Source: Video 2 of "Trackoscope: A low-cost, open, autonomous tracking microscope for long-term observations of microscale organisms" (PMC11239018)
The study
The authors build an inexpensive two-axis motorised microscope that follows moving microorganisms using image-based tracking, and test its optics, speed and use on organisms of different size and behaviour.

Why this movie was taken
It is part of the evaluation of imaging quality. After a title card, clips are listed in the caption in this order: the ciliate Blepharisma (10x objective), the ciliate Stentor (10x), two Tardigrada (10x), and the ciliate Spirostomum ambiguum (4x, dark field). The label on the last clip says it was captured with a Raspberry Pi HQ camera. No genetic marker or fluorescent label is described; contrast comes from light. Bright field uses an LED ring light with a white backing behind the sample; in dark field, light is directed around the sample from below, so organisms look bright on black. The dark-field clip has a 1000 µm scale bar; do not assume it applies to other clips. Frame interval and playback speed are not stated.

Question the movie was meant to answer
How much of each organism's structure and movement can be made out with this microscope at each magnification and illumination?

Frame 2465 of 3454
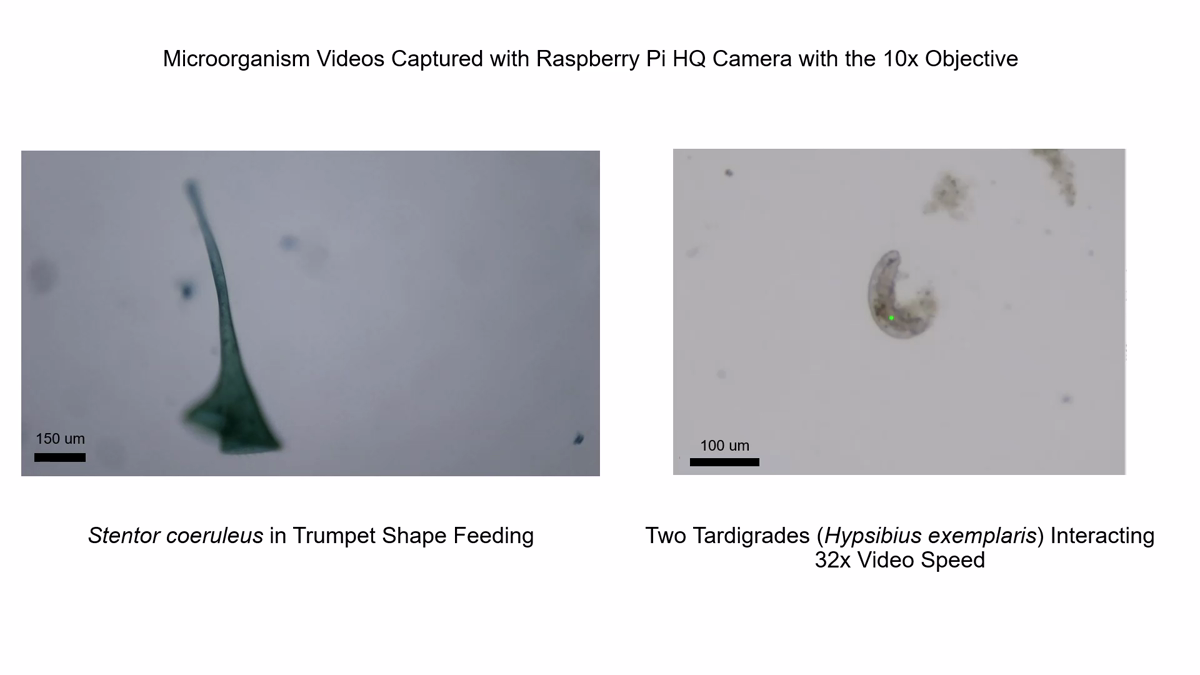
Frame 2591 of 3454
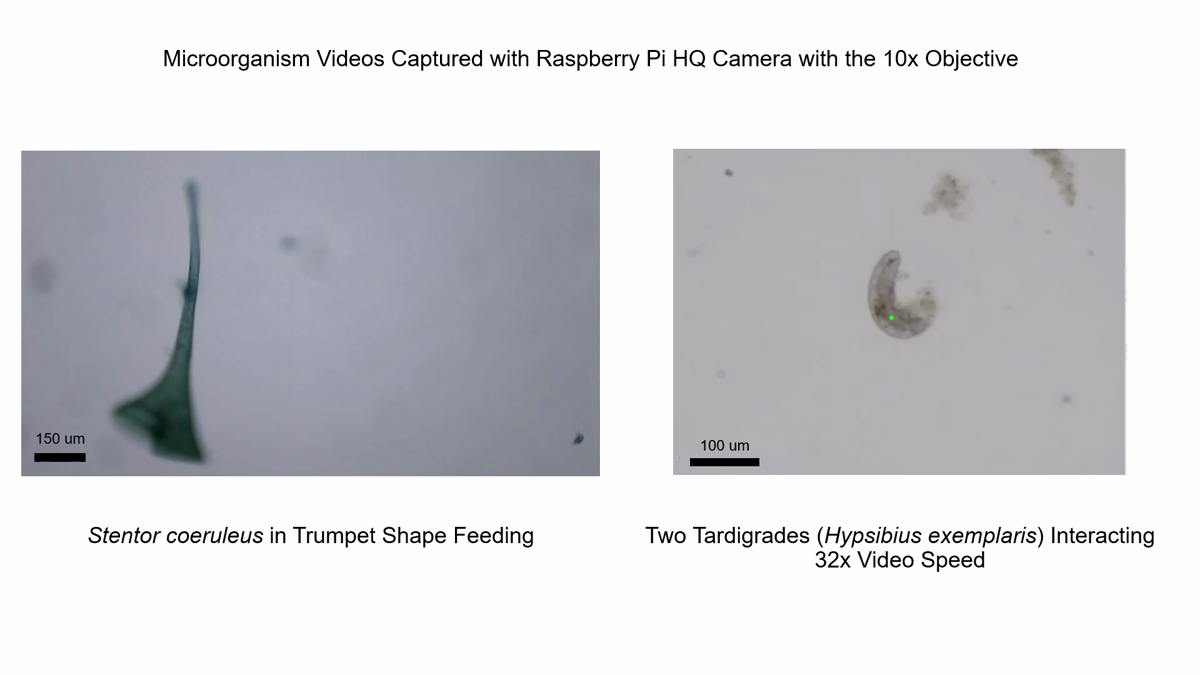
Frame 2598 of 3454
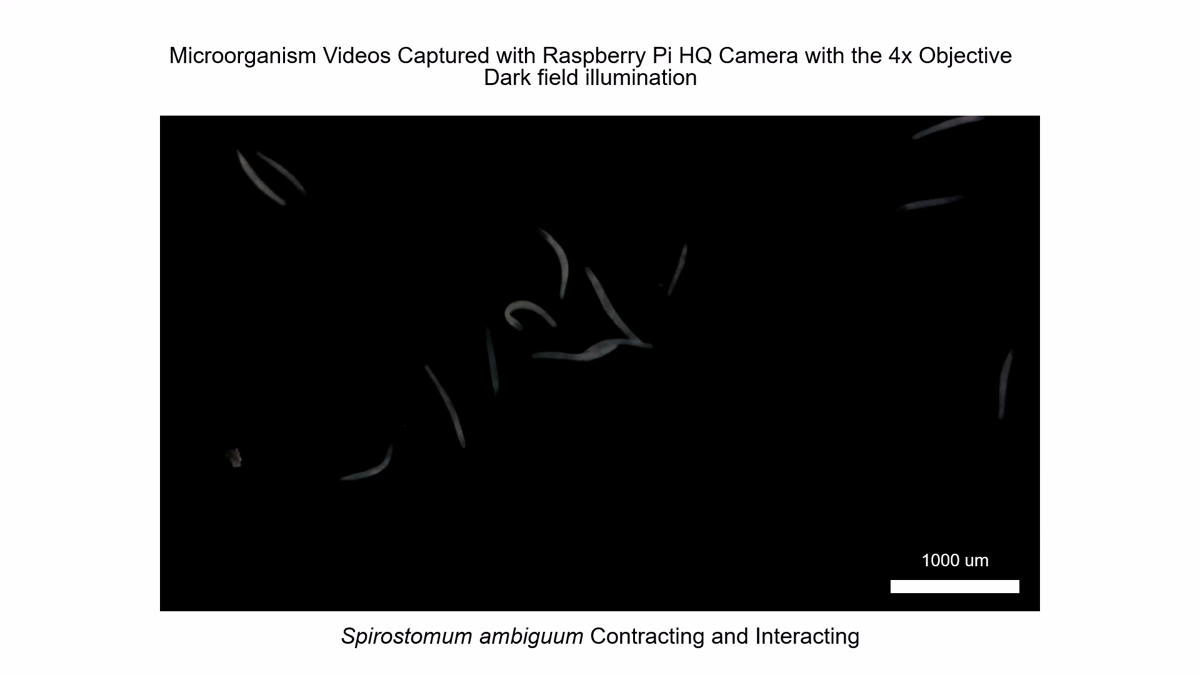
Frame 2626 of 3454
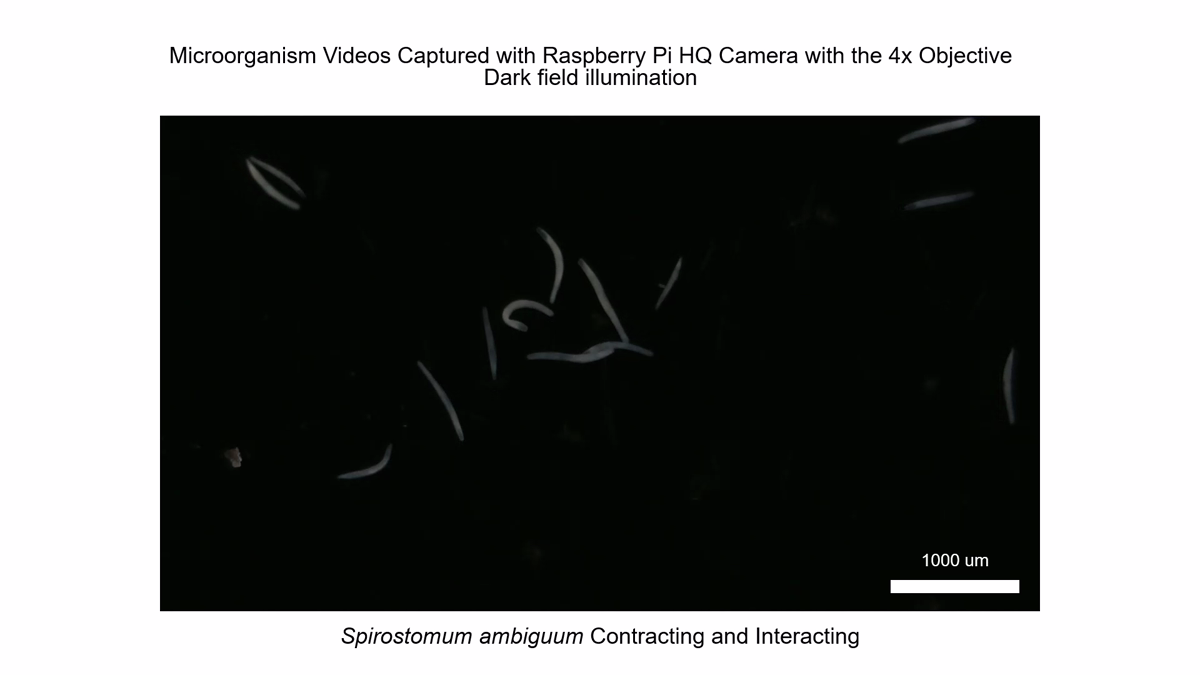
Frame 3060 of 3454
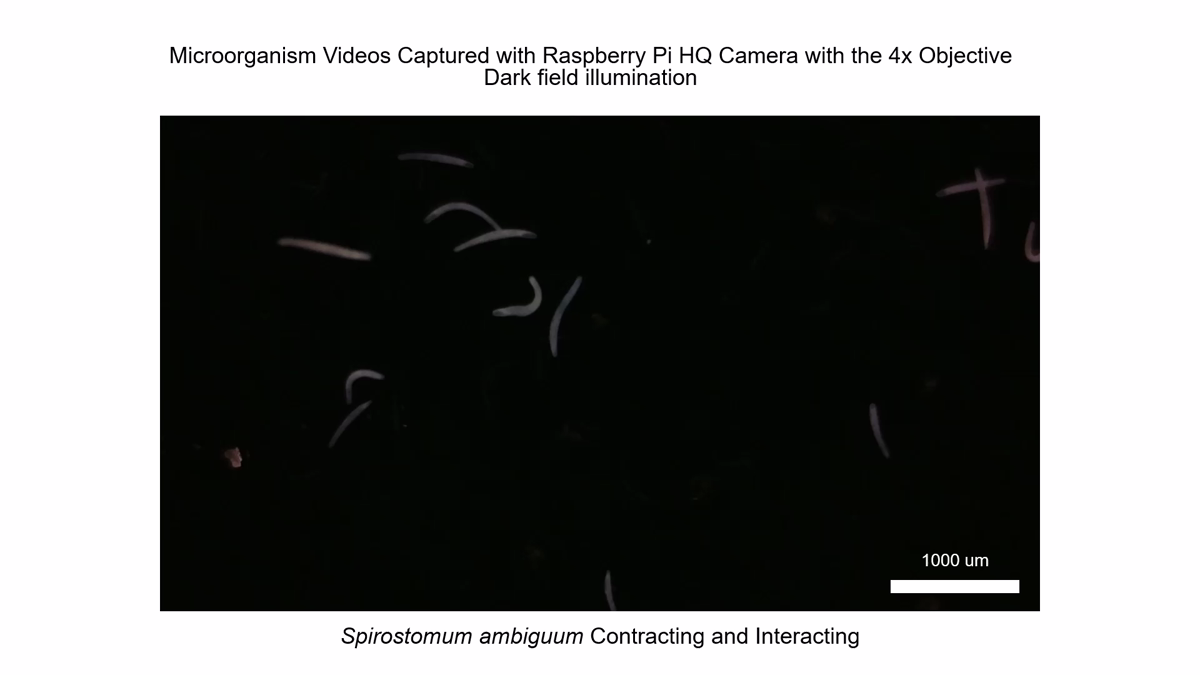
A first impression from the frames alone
Two crossing Spirostomum contract together while a nearby bundle stays long. Frames: two long cells cross for some time. Within one sampling gap of six frames both become short, thick, bright bodies of about half the length. At frame 2761 two compact bodies lie next to a tight bundle of slender cells that did not shorten. Established: calcium triggers Spirostomum contraction within milliseconds, and contraction flow can trigger neighbours in dense groups. Inference: the trigger may have passed by contact within the pair yet stayed below threshold for cells lying a few body widths away, or both cells met one local stimulus. The sharp edge of the response is the interesting part, because the bundle is close enough to feel some flow.

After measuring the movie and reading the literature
Two crossing cells contract together; neighbours stay long
In one event, two giant single-celled swimmers that overlapped in the image shrank to half length within the same six video frames while four cells from about a tenth of a millimetre away did not; in the only other clear event, one cell shrank alone beside closer neighbours.

Spirostomum is a worm-shaped ciliate that, when disturbed, snaps to about half its length in milliseconds. What cannot be settled comes first: with every sixth frame kept, the delay between two contractions, the flow and true contact in depth are all unmeasured.

In this dark-field clip two cells meet near frame 2635 and overlap for roughly a hundred frames, one bent into a hook. From 2731 the straighter cell slides backwards out of the hook; at 2749 only its tail still meets it in projection. By 2755 both are short, thick and bright: centrelines fall from 84 and 80 px to 40 and 37 px, then lengthen slowly. There is no tint step in that gap, and a tipping cell would not thicken and re-extend like this. The observation is confirmed.

Four bundle cells stay long, the closest about 109 µm edge to edge. No extra bundle displacement appears in the event gap, although a speck steps 6.4 px in the next one, unexplained. A distant cell also shortens from 35 to 31 px in the event gap, as part of a gradual turn.

The clip holds a comparison the first reader did not list. Between 3211 and 3217 one cell contracts from 79 to 42 px while two neighbours about 42 and 60 µm away remain extended. Thus 1 of 2 clear events was paired; 1 of 1 overlapping partner responded, against 0 of 6 close non-overlapping cells. But other cells overlapped for many frames with no abrupt contraction, so overlap alone is not a trigger.

The best reading of this one event is coupling inside the pair: a tug, or one contraction setting off the other. Coincidence in overlapping partners is unlikely (about 0.3%, rough and after the fact); a very local shared stimulus remains possible. That the bundle lay below threshold is inference; orientation, depth, cell state or refractoriness would do as well.

S3 is sped up 16 times and cannot test repetition. The source paper mentions "multiple contractions" and labels the clip "Contracting and Interacting", but describes no coupling in the passages read, nor in Figs 2 and 3. The nearest paper opened, PMC13558792, covers contraction on slight mechanical stimuli only. Flow-triggered contraction of neighbours is, from memory, established for this genus (Mathijssen et al. 2019, not retrievable). One paired and one solitary event add an illustration, not a rule. High-speed recording of touching and nearly touching pairs would decide.

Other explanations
Shared outside stimulus (vibration, debris, chemical), about 18%. For: simultaneous onset. Against: a dish-wide jolt should also reach the bundle (0 of 4) and no image shift was seen. One distant cell shortened from 35 to 31 px in the same gap, but as part of a gradual change. A very local stimulus cannot be excluded.

Hydrodynamic triggering without contact, about 10%. For: known mechanism in dense groups (from memory). Against: no response in 4 cells from 109 µm or in 2 cells at 42-60 µm. These comparisons ignore depth and orientation, and no flow was measured.

Coincidence of two spontaneous contractions, about 6%. For: a solitary contraction does occur in the clip; two in one gap is a 2% event. Against: they were also overlapping partners.

Tipping in depth, refocusing, exposure change or splice, about 1%. Against: thickening with shortening, gradual re-extension, continuous movement of other cells, no colour step in that gap.

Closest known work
Nearest opened: PMC13558792 (in part). Same: S. ambiguum, contraction on slight mechanical stimuli. Differs: freeze-drying for electron microscopy; no triggering between cells in the passages read. Left as new relative to it: one example of two overlapping cells contracting in the same gap while nearby cells do not.

PMC12661445 (opened in part): mentions ultrafast calcium-driven Spirostomum contraction; nothing on neighbours in the passages read.

Nearest known but not opened: Mathijssen et al. 2019 (Nature, "Collective intercellular communication through ultra-fast hydrodynamic trigger waves"), from memory only; a title search in PMC did not return it. As recalled, Spirostomum contraction triggers neighbours through flow, and spread depends on density. Differs: waves in dense groups, not one overlapping pair with unaffected neighbours. If recalled correctly, little of principle is left as new.

PMC6189993 (Vorticella review; opening of abstract only, not opened): millisecond contraction in another ciliate.

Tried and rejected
- Third contraction near the right edge (2719-2809): gradual shortening while turning, including 35 to 31 px in the event gap; likely foreshortening.
- Bright compact cell at 3097-3139: gradual folding or tipping, recovers by 3151.
- Cells at lower left, 3409-3445: gradual bending and tilting.
- Other crossings as controls for overlap alone: right-edge cross 3049-3115 and central crossing 2983-3025 viewed every 6 frames, no abrupt contraction; 2857-2977 viewed only every 12-24 frames, with the detector run every 6.
- Flow from bundle displacement: no signal beyond swimming. The tracker was not validated on a known shift, and six-frame sampling could miss brief movement, so this is not proof of no flow. The speck's 6.4 px step after the event is unexplained.
- The compact-body detector finds both events seen by eye, but can miss cells that overlap or leave the field.
- S3 for repeats: too coarse.

